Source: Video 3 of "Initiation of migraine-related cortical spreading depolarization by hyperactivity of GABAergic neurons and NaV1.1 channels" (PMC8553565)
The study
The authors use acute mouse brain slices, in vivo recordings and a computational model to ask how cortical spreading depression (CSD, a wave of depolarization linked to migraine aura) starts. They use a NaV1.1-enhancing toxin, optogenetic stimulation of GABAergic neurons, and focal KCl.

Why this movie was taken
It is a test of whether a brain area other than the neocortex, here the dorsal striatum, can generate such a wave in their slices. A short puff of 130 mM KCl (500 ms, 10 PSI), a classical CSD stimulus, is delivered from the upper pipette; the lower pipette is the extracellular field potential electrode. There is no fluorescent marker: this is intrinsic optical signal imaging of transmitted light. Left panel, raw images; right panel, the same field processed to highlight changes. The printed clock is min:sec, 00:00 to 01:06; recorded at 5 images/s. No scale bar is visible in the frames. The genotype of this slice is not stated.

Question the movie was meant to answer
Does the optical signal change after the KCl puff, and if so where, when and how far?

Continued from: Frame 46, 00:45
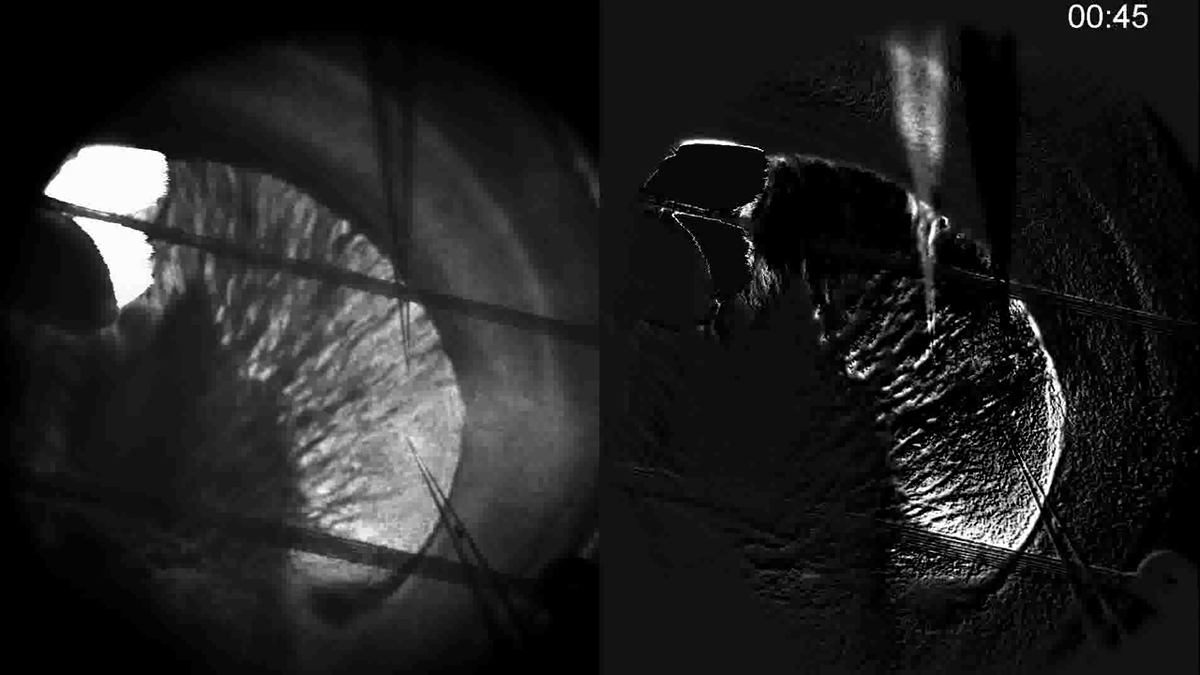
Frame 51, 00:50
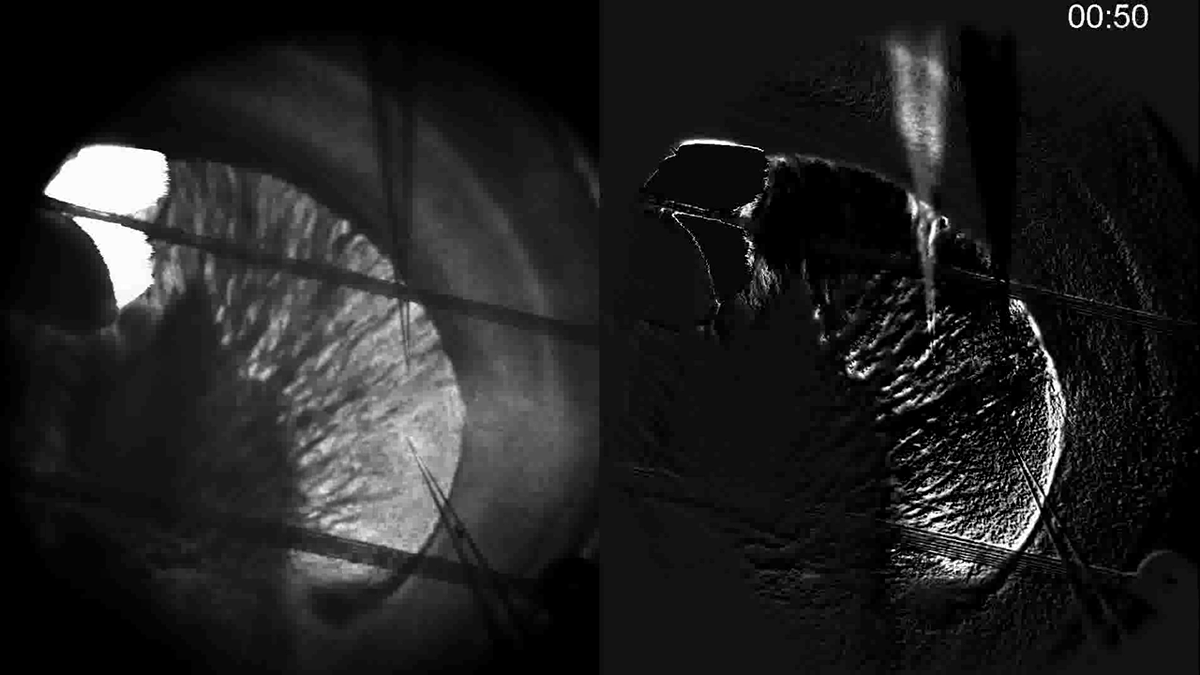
The spreading depolarization has passed beneath the lower slice-holding thread and is recruiting the ventral striatum beyond it. Tissue there brightens progressively from about 00:47 and forms a clear patch against the thread by 00:50, while striatum on the near side dims. This opposite change fits a travelling wave better than overall brightening or a shift of the slice. It also settles the doubt at 00:45: the band narrowed because its leading part was hidden, not because the wave had stopped.

Neurons under the thread probably relayed K+ and glutamate release across the gap, so any compression did not block regeneration. The newly invaded cells are probably taking up water, while those just behind enter the darker phase, although a bright fringe remains beside the thread and the capsule.

The new patch stays inside the dark, curved ventral border, probably white matter continuous with the capsule, and the cortex still shows no front.

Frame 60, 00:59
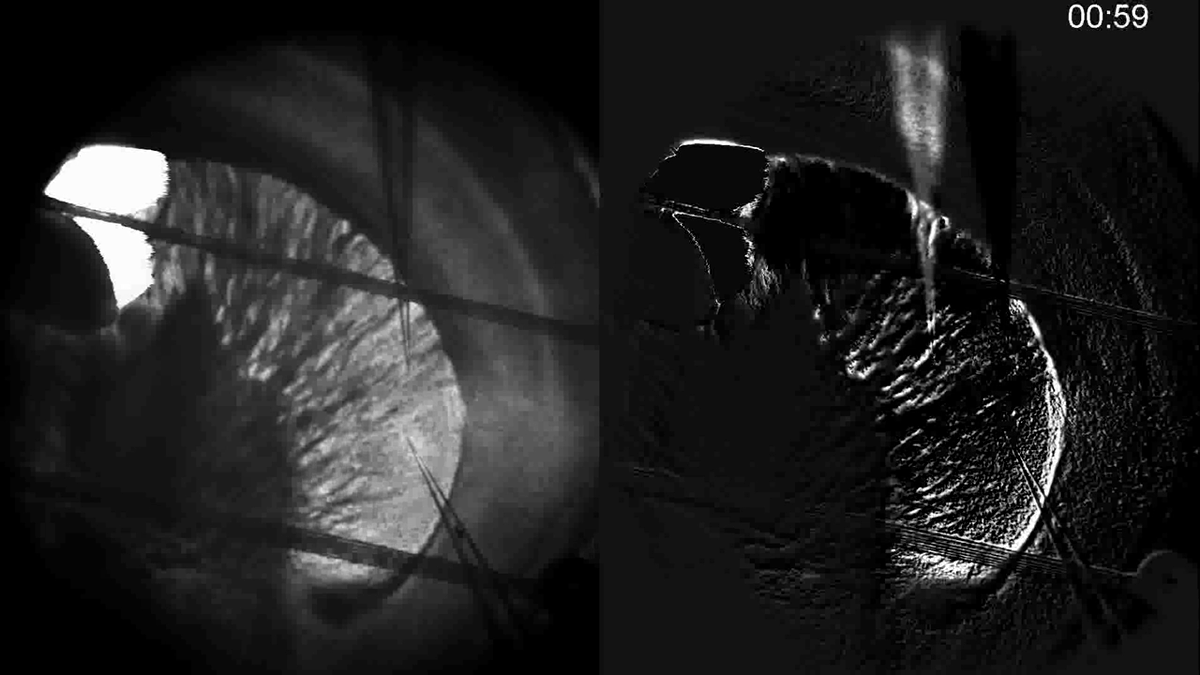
The spreading depolarization is probably reaching its anatomical end. Over these nine seconds, striatum beyond the lower thread keeps brightening, and the patch grows mainly medially, with a smaller ventral advance that brings it against the dark curved ventral border, where it goes no farther. The medial edge advances more slowly toward the end. Newly recruited neurons and astrocytes there are probably swelling, with few unrecruited somata and dendrites left ventrally to regenerate K+ and glutamate release. The border probably acts as the capsule does, although tissue beyond it and medial to the patch transmits little light and could hide a continuation.

On the near side of the thread, striatum loses its brightness steadily, from the electrode toward the thread, as its cells enter the darker phase. This stays mottled up to the KCl pipette, so scattering has not returned to the pre-wave state almost a minute after the puff; slow ionic recovery or lasting dendritic beading could explain that. The rim along the capsule barely changes, so part of it is probably tissue displacement. No second wave starts, and cortex shows no front.

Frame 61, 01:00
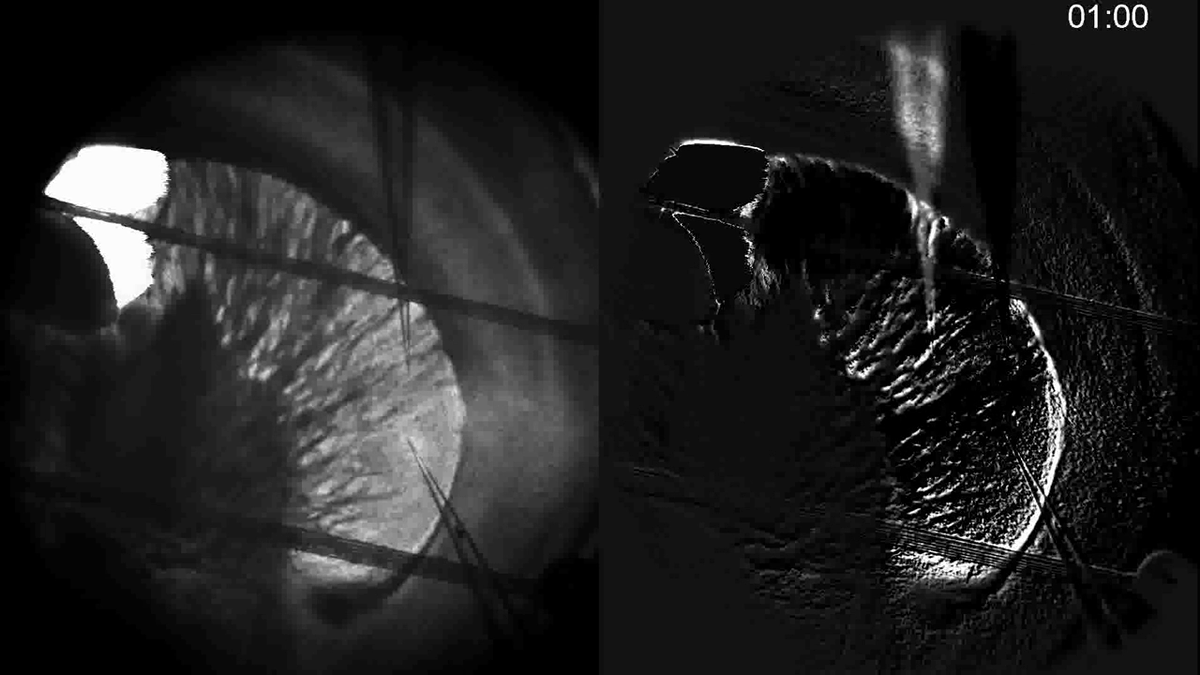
The striatum probably changes little in this one second. Beyond the lower thread, the last-recruited tissue stays bright against the ventral border, so its neurons and astrocytes are probably still swollen. The slight darkening of the invaded striatum and brightening at the patch's medial edge arrive together as the video refreshes, so they are earlier slow changes shown late, not a new event. No front emerges past the border. At the very rough 2–3 mm/min estimated earlier, the spreading depolarization would cover only about 30–50 µm in this time, so the pause fits arrest at the border but cannot prove it.

Striatum between the KCl pipette and the thread stays in its darker, mottled phase, with no return toward the pre-wave texture. Restoring ion gradients and cell volume probably takes these cells much longer than the brief swelling at the front, although the optical signal cannot show whether their membranes have already repolarized. The cortex still shows no front.

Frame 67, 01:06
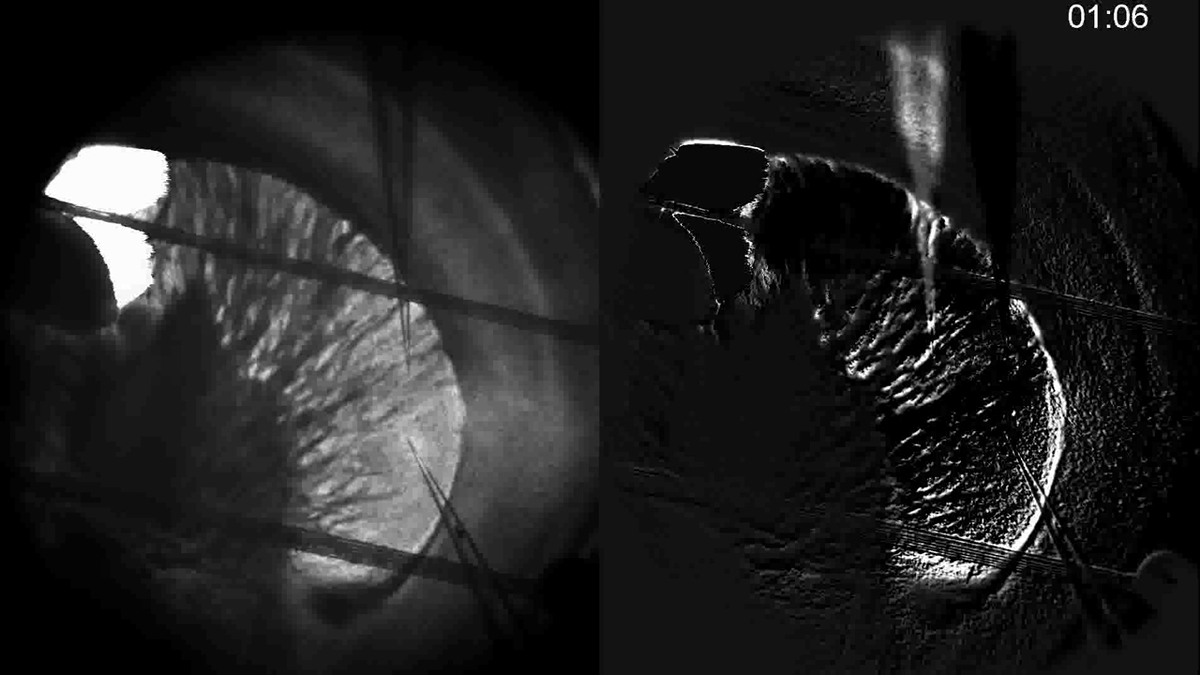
The spreading depolarization has most likely stopped at the ventral border of the striatum. The last-recruited tissue beyond the lower thread stays bright and brightens only slightly more, its edges hardly move, and no front appears past the border. At the rough 2–3 mm/min estimated earlier, six seconds would carry a wave about 200–300 µm, so this stillness supports arrest much better than the one-second pause did. Poorly transmitting tissue ventral and medial to the patch could still hide a weak continuation, and video compression could suppress a faint one.

Neurons and astrocytes in that patch are probably still swollen, as it has not yet darkened. Nearer the KCl pipette, striatum between the core and the electrode tip transmits about 15–25% less light than before the wave, with no sign of return. Recovery has therefore not begun optically when the movie ends, about a minute after the puff.

In this slice, then, KCl evoked one optical wave that ignited at about 00:12, swept ventrally through the lateral striatum and never visibly entered cortex. This fits a striatum able to sustain spreading depolarization, although the field-potential trace is needed to confirm depolarization itself.

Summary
Striatal spiny neurons and astrocytes normally hold extracellular K+ low. A large enough K+ load can defeat clearance, so that depolarized neurons release K+ and glutamate and recruit their neighbours. Swelling and later structural changes then alter light transmission. Here, tissue at the KCl pipette switched to lower transmission between 00:02 and 00:04, probably when the puff arrived. This dark core spread locally and ever more slowly, as diffusing K+ would, until a bright arc formed beside it at about 00:12. The arc reached the recording electrode by about 00:20, passed it by 00:27 and neared the lower thread at 00:38, becoming stronger and roughly one and a half times faster on the way. It emerged beyond the thread from about 00:47 and stood against the ventral border by 00:59, with little change to 01:06. Such strengthening travel favours regeneration over passive K+ diffusion. Most regions above the thread brightened transiently, then became darker and mottled, without recovery by the end; the capsule-side rim stayed bright, perhaps partly through displacement. A fast dark streak from the pipette (about 00:11–00:18) was probably drifting KCl solution, not a wave. Depolarization, transmitter release and swelling are inferred from transmitted light, not measured.

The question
Yes, the optical signal changes after the KCl puff. A local change starts at 00:02–00:04 and a travelling front appears from about 00:12. It moves from the dorsolateral striatum near the pipette, past the electrode, to the ventral border by about 00:59 (00:20, 00:38, 00:50 and 01:06 show its course). No front is visible in cortex; outer cortex only dims early, without a bright phase, probably from lighting or the bath. The movie answers where, when and how far clearly in anatomical terms, except medially, where poorly transmitting tissue hides the wave's limit. Distance and speed are only rough because there is no scale bar. Whether this is spreading depolarization is strongly supported but needs the field-potential trace, and one slice cannot show how reliably the striatum responds.

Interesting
First, the wave follows the external capsule without visibly crossing it. White matter may lack enough somata and dendrites for regeneration. In rat slices in normal medium, cortical waves likewise never spread to the striatum [PMC8094470], although those waves often stopped early. I am confident of the pattern, less of the cause; K+ and voltage recordings on both sides, with KCl applied at the capsule, would test it.

Second, about nine seconds separate the local response from the travelling band, and the front then quickens. A critical volume of neurons may need recruiting before regeneration takes over. Confidence is moderate, because the puff time is inferred. Graded puffs with K+ electrodes, with and without NMDA-receptor or sodium-channel blockers, could define the threshold.

Third, the clear front runs ventrally. Dorsomedial striatum, where fibre bundles are denser, changes by no more than a few percent, against 10–30% in the wave. I am fairly confident that no comparable wave entered it, but not why: myelinated bundles might hinder recruitment, or the pipette's position might decide the course. Puffs at different sites and slice angles, with voltage or calcium imaging, would separate these.

